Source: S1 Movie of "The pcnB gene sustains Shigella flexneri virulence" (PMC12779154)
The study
The authors compare wild-type Shigella flexneri (M90T) with a mutant lacking pcnB, a chromosomal gene encoding poly-A polymerase I, in culture and in infections of human intestinal epithelium grown from jejunal stem cells (enteroids).

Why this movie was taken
To follow individual invasion foci after bacterial entry into flat (2D) enteroid-derived epithelial monolayers. Left panel: wild type (S.flex wt); right panel: S.flex ΔpcnB. Grey is transmitted light (DIC). Green is GFP from the intracellular reporter puhpT-GFP carried by the bacteria. Magenta is presumably DRAQ7, a membrane-impermeable dye marking dead or permeabilised epithelial cells. Gentamicin was in the medium. Live widefield imaging, 40x objective, one image every 30 min; the printed clock (h:min, apparently after infection) runs from 04:00 to 20:00. The scale bars differ in drawn length, so the panels are displayed at different magnifications; the related figure gives 50 µm, but the movie caption gives no value.

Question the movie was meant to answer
What happens over time to the GFP-positive area and to dye-positive cells in each panel, and do the two strains differ?

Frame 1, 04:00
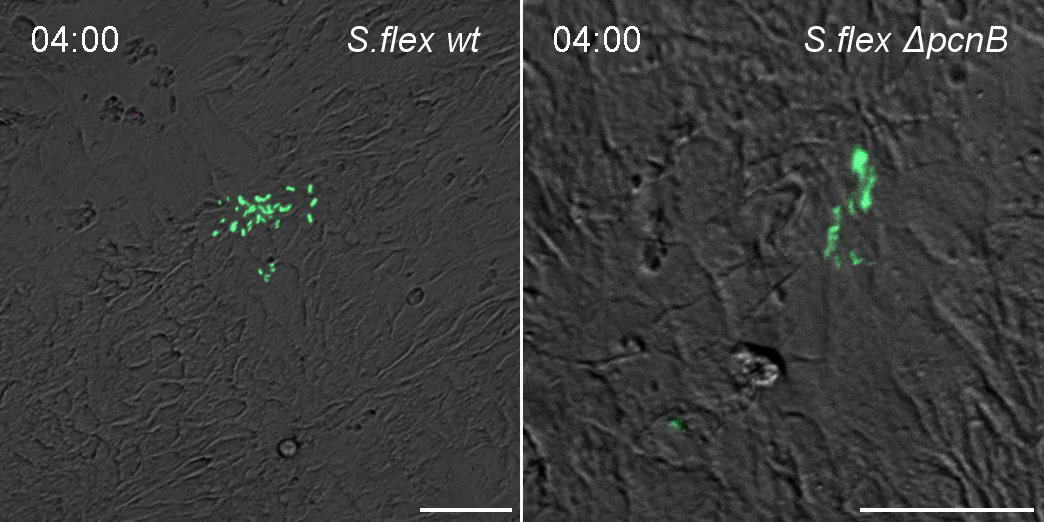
The epithelium is hosting early intracellular infections in both panels, with little sign of epithelial death at the foci. *Shigella* is known to enter enterocytes using its plasmid-encoded type III secretion system, escape the vacuole and multiply in the cytosol. There IcsA drives actin-based motility, pushing bacteria into neighbouring cells. The uhpT promoter responds to host glucose-6-phosphate, so GFP marks bacteria that have reached the cytosol, while gentamicin suppresses extracellular growth. The epithelium can counter by killing and extruding infected cells, and DRAQ7, presumably the dye used, would enter once membranes fail. In the same kind of enteroid monolayer, *Shigella* spreads only if the secreted effector OspC3 delays this death long enough for IcsA-driven spread (PMC12239579).

In the wild-type focus, a few dozen rods lie mostly separate, with a handful in a small group nearby, consistent with replication and some dispersal, although the small group could be an independent entry. The ΔpcnB bacteria form a tighter, elongated cluster, plus one faint isolated spot; the higher magnification makes this focus look larger than it is. Both strains have therefore entered and switched on the reporter.

The test is whether the mutant sustains spread. Poly-A polymerase I hastens decay of antisense RNAs that restrain plasmid replication, and in *S. flexneri* itself its loss lowers expression of the type III system and weakens maintenance of a resistance plasmid (PMC12140428). The mutant may therefore be short of virulence factors, and reporter dosage could fall too.

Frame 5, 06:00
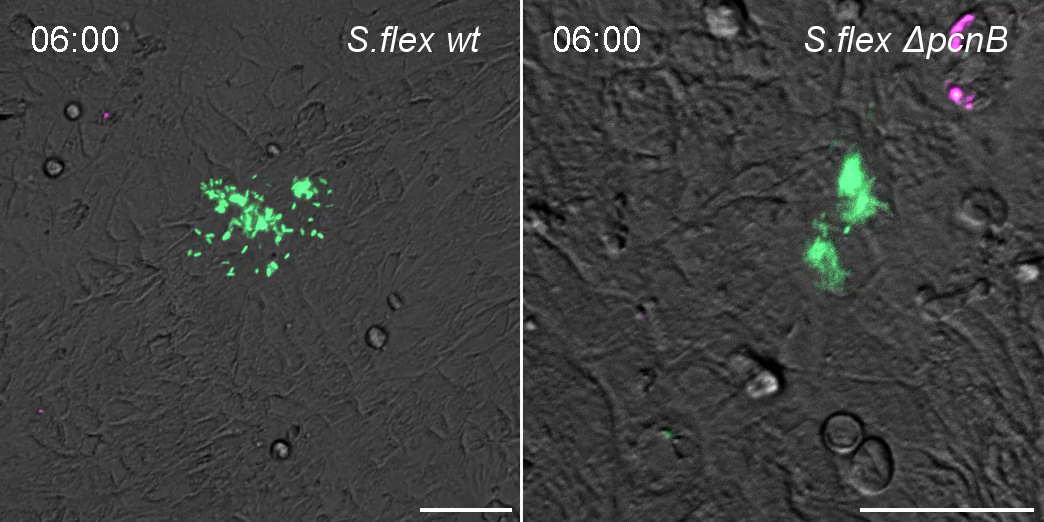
Both strains are multiplying inside the epithelium, but the wild type is also dispersing while the mutant mostly fills in the territory it already held. The wild-type bacteria have formed dense knots in the centre and at one flank, with single rods scattered around them. The focus widens from about 1.1 to 1.6 scale-bar lengths and now takes in the formerly separate small group. Growth with IcsA-driven motility and entry into neighbouring cells would explain this, although cell borders are too indistinct to confirm transfer.

The ΔpcnB bacteria thicken into two compact masses, lengthening only from about 0.7 to 0.8 scale bars, with a few faint specks beyond. Cytosolic growth therefore continues without pcnB, while weaker spread is only a possibility from one focus; blur hides individual rods. The isolated faint spot does not expand.

Neither focus takes up appreciable dye. Dye-positive material appears from 05:30 in the mutant panel, but away from visible bacteria, so it probably reflects background death or shedding.

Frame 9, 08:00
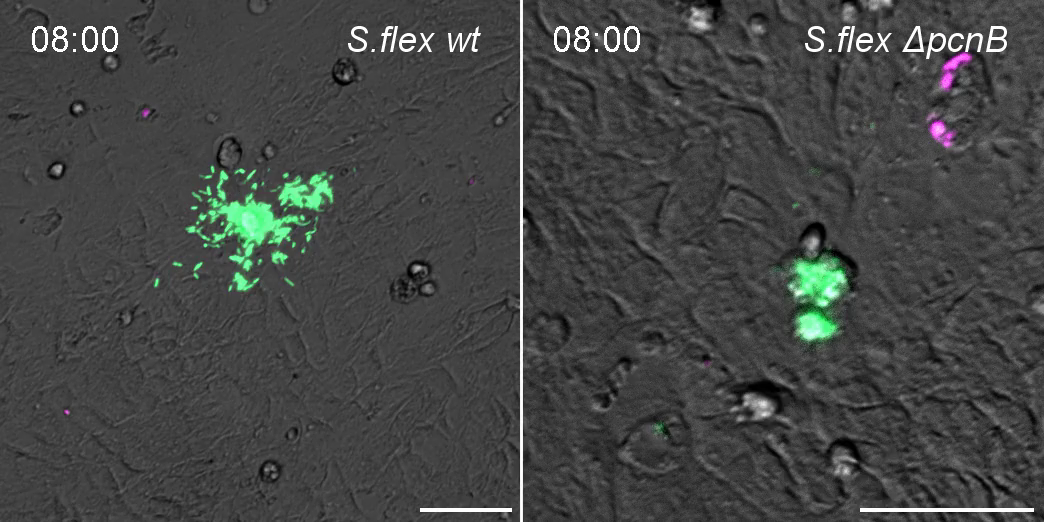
The epithelial cells carrying the ΔpcnB bacteria are rounding up, probably at the start of extrusion, while the wild-type focus keeps growing and dispersing.

The mutant's two masses hold their outline but thicken a little until 07:00, with short spurs and a few faint GFP specks at their edges, so some growth and perhaps slight dispersal continue. At 07:30 the masses draw together and begin to shift as a unit. By 08:00 they sit in two compact, rounded bodies, the larger one refractile and lumpy, shortening the focus from about 0.8 to 0.5 scale bars. The smaller GFP area thus reflects host contraction rather than bacterial clearance. Neither body takes up appreciable dye, so gross membrane failure has not occurred. In other enteroid infections, inflammasome signalling drives extrusion of infected cells; blebbing apoptosis or simple detachment could look similar, and widefield imaging cannot show lifting directly. Only faint GFP specks remain outside.

Wild-type bacteria pack the centre into a bright core while rods advance outward, widening the focus from about 1.6 to 1.9 scale bars. The core may mark a heavily loaded cell beginning to round, but bacteria already lie well beyond it, so losing that cell would not end this infection.

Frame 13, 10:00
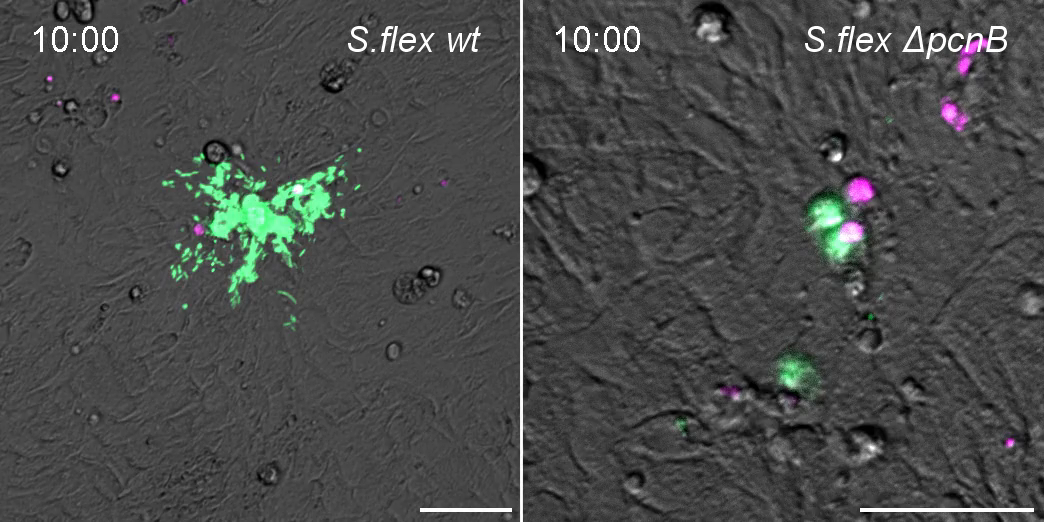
The epithelium is now shedding the ΔpcnB-infected cells, while the wild-type infection loses little ground to host death. The larger mutant-filled body loosens at 08:30 and resolves by 09:00 into two rounded bodies, either separate cells or fragments. The third, probably the former smaller body, moves away until about 0.85 scale bars separate it from the pair. This mobility and blurring support detachment, with only faint GFP specks left behind. Two compact dye-positive bodies beside the pair from 09:00, one overlapping it, are probably condensed nuclei of dying cells, whether infected or neighbouring. The drifting body takes up no clear dye, so detachment can apparently precede membrane rupture.

Wild-type bacteria fill the gaps between clusters and widen the focus from about 1.9 to 2.1 scale bars. Beyond the lower edge, a lone bright rod at 08:30 is followed by a smooth curved bacterium about twice the usual length, probably one that elongated without dividing, and by a few short rods ahead of it. This outpost, separated from the mass by unoccupied epithelium, fits motile spread into a new cell. Dye-positive spots by 10:00, one inside and one at the flank, suggest local death, yet the focus stays spread through the layer.

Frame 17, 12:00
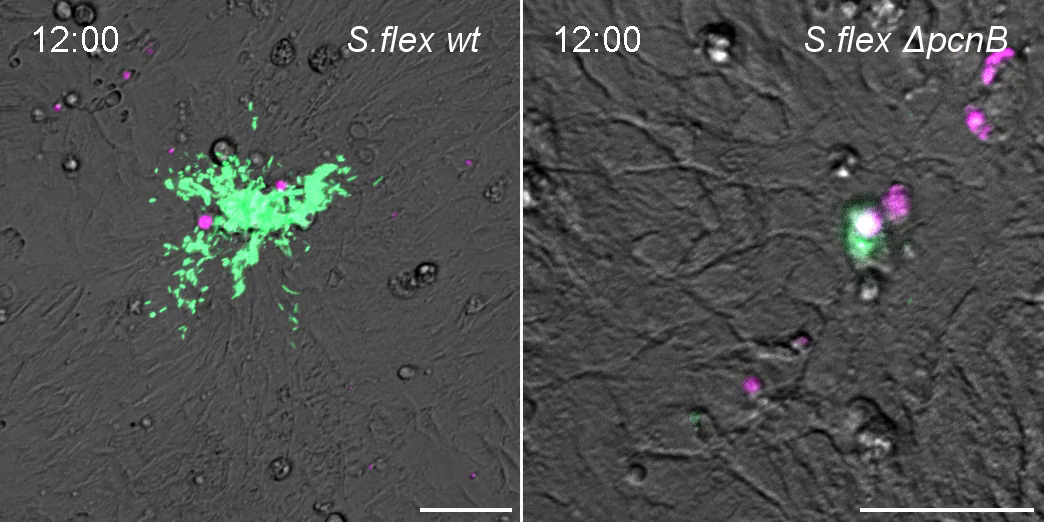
The wild-type infection is still reaching new parts of the epithelium, while the ΔpcnB infection is being reduced to dying, shed cells. Wild-type rods appear beyond the upper border by 11:00 and persist there, and the short rods of the lower outpost scatter further outward, while the long curved bacterium behind them hardly moves. The focus widens from about 2.2 to 2.6 scale bars and grows at least as much across the other axis. Small groups separated from the mass favour motility and cell-to-cell spread over growth in place, although extracellular carriage cannot be excluded. The two dye-positive spots persist, so local death is not containing this focus.

In the mutant panel, the drifting infected body is gone by 10:30, although at 10:00 it still lay well inside the field. It has probably floated away or out of the focal depth, supporting detachment, though rupture with loss of GFP is possible. The remaining pair compacts into one body by 11:30, with a dye-positive nucleus overlapping the bacteria, and its GFP area shrinks by about 40% from 10:00. An infected cell has probably lost membrane integrity, though widefield could superimpose a dead neighbour and a lifting cell would also dim. Persisting GFP does not prove living bacteria, since the protein is stable. Only faint specks remain elsewhere, with no new focus around them.

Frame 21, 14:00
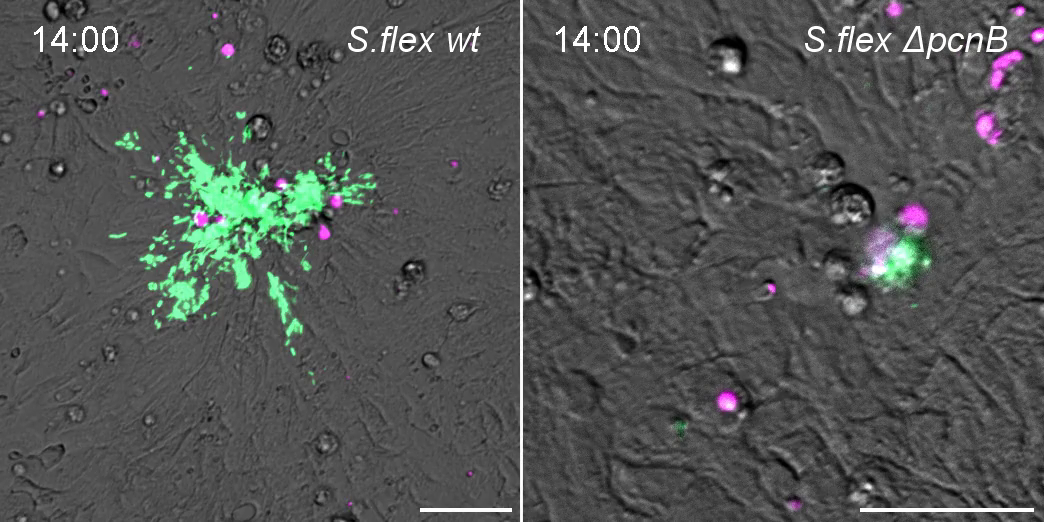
The wild-type infection keeps seeding its front and then filling in behind it, even as more epithelial cells die within its territory. The lower file of scattered rods thickens into a dense column while its tip moves outward, consistent with motile bacteria arriving first and replicating afterwards. New groups also appear beyond the upper and lateral borders, widening the focus from about 2.6 to 2.9 scale bars. Three more dye-positive bodies appear by 13:00, two beside the densely loaded flank and a small one at the opposite flank, making five in or against the focus. These are probably nuclei of infected or bystander cells, but death still trails the spread.

The mutant-filled body is now degrading rather than starting a new focus. Its GFP area is smallest at 13:00 and recovers partly by 14:00. Its dye-positive nucleus stays compact until 13:30. By 14:00 the signal is weaker, diffuse and partly separated from the lumpy GFP mass, suggesting nuclear breakdown, although rotation or defocus of a loose corpse could look similar. Rounded, refractile cells without visible GFP gather beside it from 13:00 to 14:00, probably neighbours detaching too. The faint GFP speck elsewhere still does not expand, while a dye-positive body near it enlarges, so death there is not matched by visible bacterial growth.

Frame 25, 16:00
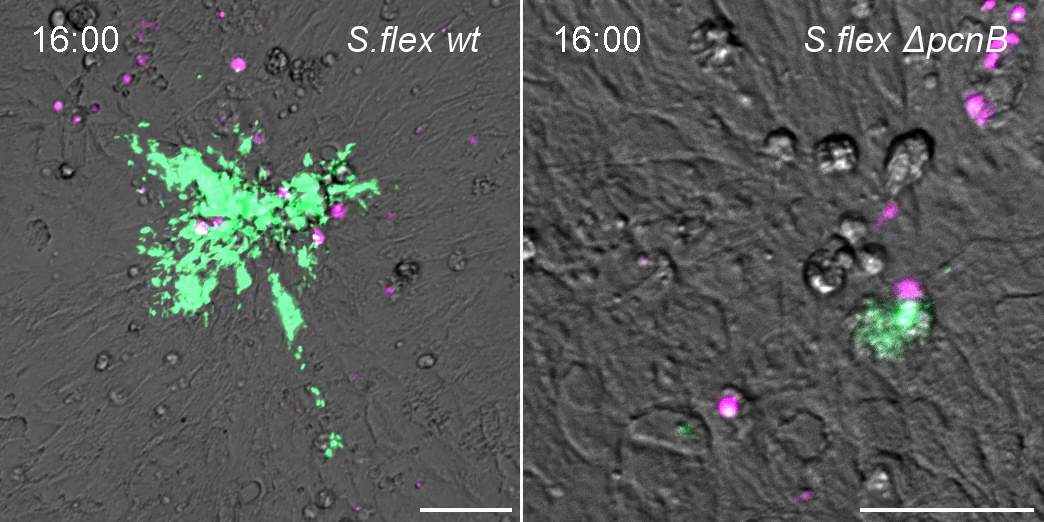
The wild-type infection is now extending mainly along one route through the epithelium. Behind the front, rods in the lower column merge into a dense spindle, probably replication filling one elongated cell. Ahead of it, a faint separate group appears at 15:00, then brightens and is joined by intermediate groups. The long axis grows from about 2.9 to 3.7 scale bars while the width hardly changes. Motile bacteria entering new cytosol and then multiplying would explain this, although extracellular carriage could seed the distant group. Compact dye-positive bodies persist in and against the focus, still without halting its spread.

The ΔpcnB-filled corpse continues to disintegrate and shift. Its diffuse dye signal disappears by 15:00, when a dye-positive streak stretches away from it. By 15:30 the corpse has moved on and left this streak behind, probably spilled chromatin or another cell's remains, while a compact dye-positive body stays attached. Its GFP mass becomes looser and half again as large between 14:00 and 15:00, then stops growing. Sudden spreading as the corpse moves fits cell breakdown or return into focus better than invasion, although some residual growth cannot be excluded. More rounded, GFP-free cells collect around it. One faint rod beside it changes position without multiplying visibly, and the distant speck, inside a visibly outlined cell, still does not expand.

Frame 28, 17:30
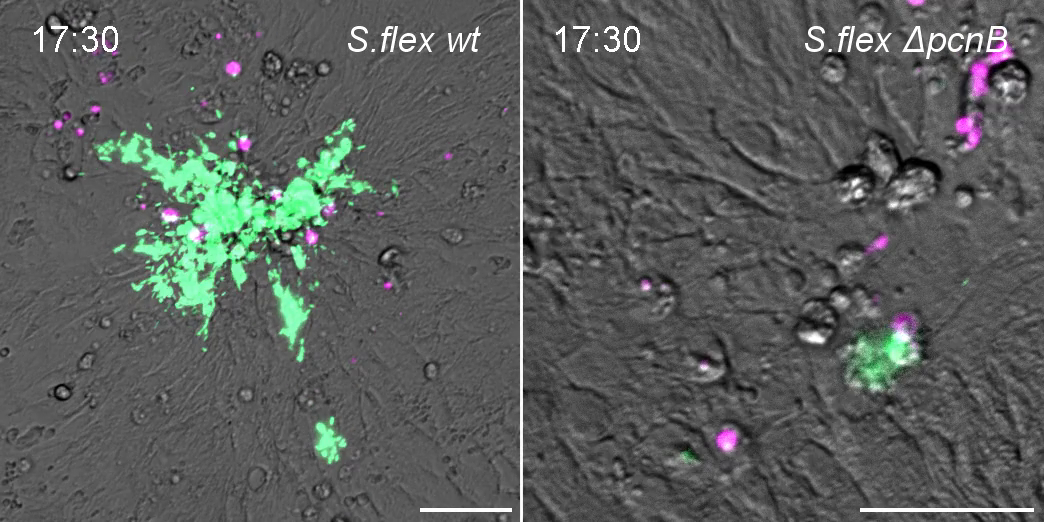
The wild-type infection has turned its distant outpost into a secondary focus while pushing new arms from the main one. The satellite's few rods thicken into a dense cluster by 16:30–17:00 that barely moves, favouring replication within a newly occupied cell. The intermediate groups vanish at 16:30, just as the satellite gains many rods. They may have moved into it or been lost with shed cells, so the gap is for now free of visible bacteria. The spindle lengthens, and lateral and upper arms advance, widening the focus from about 2.9 to 3.4 scale bars. Dye-positive bodies become clear by 16:30 at the upper border and left flank. Rounded, tightly packed masses near the centre suggest that some heavily loaded cells are contracting, yet losses still trail spread.

The ΔpcnB-filled corpse keeps its GFP area, but its attached dye-positive body dims and becomes ring-like, consistent with nuclear breakdown or defocus. The nearby rod and distant speck persist without visible multiplication. A compact dye-positive nucleus still lies close to the speck, so a cell beside or overlying its host has died, although the speck's own cell is now too faintly outlined to judge.

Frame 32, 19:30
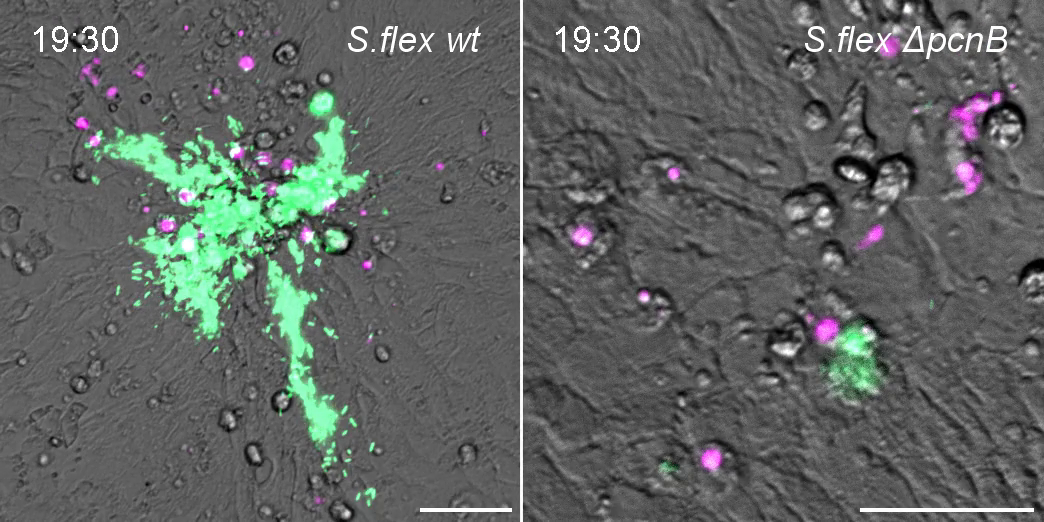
The wild-type infection has turned the corridor to its satellite into continuous infected territory. Rods reappear across the gap at 18:00, and the column is nearly continuous by 19:30, consistent with bacteria entering from one or both ends and then multiplying. Loose rods lie beyond the former satellite from 18:00 and reach further by 19:00, so it now acts as a new front, carrying the long axis from about 3.7 to 4.5 scale bars. In *Listeria* foci, a few such far-travelling bacteria set the frontier (PMC6363384); the same may hold here.

The epithelium is also contracting around some wild-type bacteria. A mass at the upper arm rounds up at 18:00 and stands apart as a GFP-filled, dye-negative body by 18:30. Another is clear at the right flank by 19:30. Both are probably infected cells being extruded. More dye-positive bodies gather at the upper border, yet removal remains local.

The ΔpcnB-filled corpse keeps its GFP area but turns at 19:30, so its dye-positive body now sits on the other side, compact and bright. The return of brightness favours earlier defocus over nuclear dissolution. New dye-positive bodies appear in GFP-free cells away from it from 18:00. The single rod and distant speck still found no focus.

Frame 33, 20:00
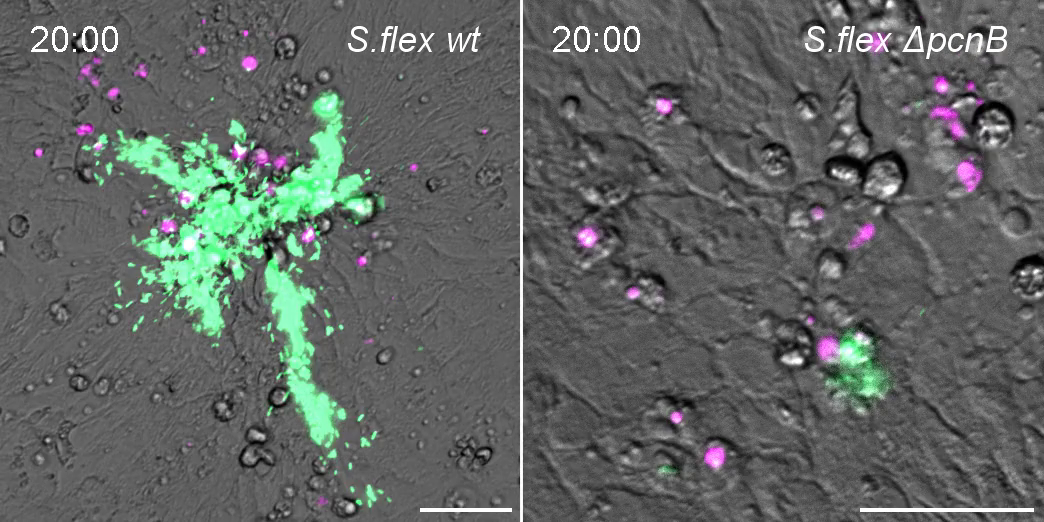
The wild-type infection ends the movie still established across many cells, while the ΔpcnB infection persists only as a dead-looking remnant. The wild-type focus gains little ground in this last half hour, holding at about 4.5 scale bars while its GFP area rises about 5%. Its long column becomes denser and smoother, consistent with replication, and loose rods remain beyond its tip. The GFP-filled rounded body at the right flank has apparently shifted against the neighbouring arm, suggesting a loose, extruding cell. The one on the upper arm keeps its round outline but now touches the arm as the arm grows toward it, so its shedding is less certain.

The ΔpcnB-filled corpse keeps its dye-positive neighbour, and the nearby rod turns and shifts slightly without multiplying. New dye-positive bodies appear in cells without visible GFP, so this death or shedding cannot be tied to cytosolic mutant bacteria.

Overall, both strains grew inside cells, but only the wild type spread faster than local cell loss. With one focus each, early shedding and impaired dissemination cannot be separated as causes of the mutant's failure; in enteroids, losing either OspC3 or IcsA also leaves foci that fail to spread and are often cleared by cell death (PMC12239579).

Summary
*Shigella* reaches the enterocyte cytosol, multiplies and is known to spread between cells by IcsA-driven motility, while the epithelium can shed infected cells. At 04:00 both strains had switched on the cytosolic reporter, and both thickened by 06:00, so early growth did not require pcnB.

The wild type dispersed as it grew. Rods appeared beyond the border and their positions later filled in, widening the focus from about 1.1 to 2.9 scale bars by 14:00. A distant group seen at 15:00 became a dense satellite by 17:00, and the corridor to it was nearly continuous by 19:30, taking the long axis to about 4.5 scale bars. Some infected cells rounded or died inside it without stopping spread.

The ΔpcnB-filled cells contracted at 07:30–08:00 and apparently detached, and one body vanished between 10:00 and 10:30. The remainder became a probably dead mass with a dye-positive neighbour and seeded no visible new focus by 20:00.

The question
Partly answered. The GFP-positive area grows almost continuously in the wild type, about 24-fold from 04:00 to 20:00. In the mutant it rises about 2.6-fold to 07:30 (wild type about 4.6-fold by then), contracts, and falls to about a quarter of its peak by 13:00. It then recovers to a little over half the peak by 15:00 and stays flat. That late recovery comes as a loose corpse shifts and spreads, so it is probably not renewed infection. The difference in spread is clear for these two foci.

Dye-positive bodies accumulate in both panels: in and around the wild-type focus from 10:00, and beside the mutant-filled cells from 09:00. Relative to GFP area, dye touching the focus stays at or below about 5% in the wild type but is roughly 20–70% in the mutant from 09:00. This resembles the high death-to-bacteria ratio reported for *Shigella* lacking OspC3 (PMC12239579), but the mutant ratio is inflated by its small, fading GFP area and by overlap in widefield. Many other dye-positive bodies lie in cells without visible GFP. A strain difference in epithelial death is therefore suggested, not shown, given unequal fields and no uninfected control. One focus per strain cannot establish a general effect, nor separate poor dissemination from early shedding.

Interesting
1. The mutant-infected cells rounded and one drifted away without clear dye uptake (08:00–10:00). Extrusion may precede membrane rupture. Confidence is moderate, because widefield cannot show lifting. Confocal imaging with membrane and caspase reporters, plus NLRC4- or CASP4-deficient enteroids, would test it. Caspase inhibition restored spread to bacteria lacking OspC3 but not IcsA (PMC12239579), so the same treatment could show whether early host death or poor motility limits ΔpcnB.

2. The epithelium around the wild-type focus becomes drawn into streaks pointing toward it. The alignment is absent at 04:00, detectable from about 09:00 and clear by 11:00–12:00, before the long column fills along the same direction. Infection may trigger tissue contraction, and aligned cells may guide spread. Confidence in the alignment is fairly high, in its cause low, since DIC shows borders poorly. Labelled junctions, tracked cell movement and myosin inhibition would test it; an ΔicsA strain would show whether the column needs actin-based motility.

3. A faint mutant speck persisted to 20:00 without visible expansion while bacteria in the main mutant focus grew early. It could be a non-growing bacterium, one with few plasmid copies, or a dead one retaining stable GFP. Confidence in persistence is fairly high, in cause low. Destabilised GFP, a division reporter and single-cell plasmid counting would distinguish these.

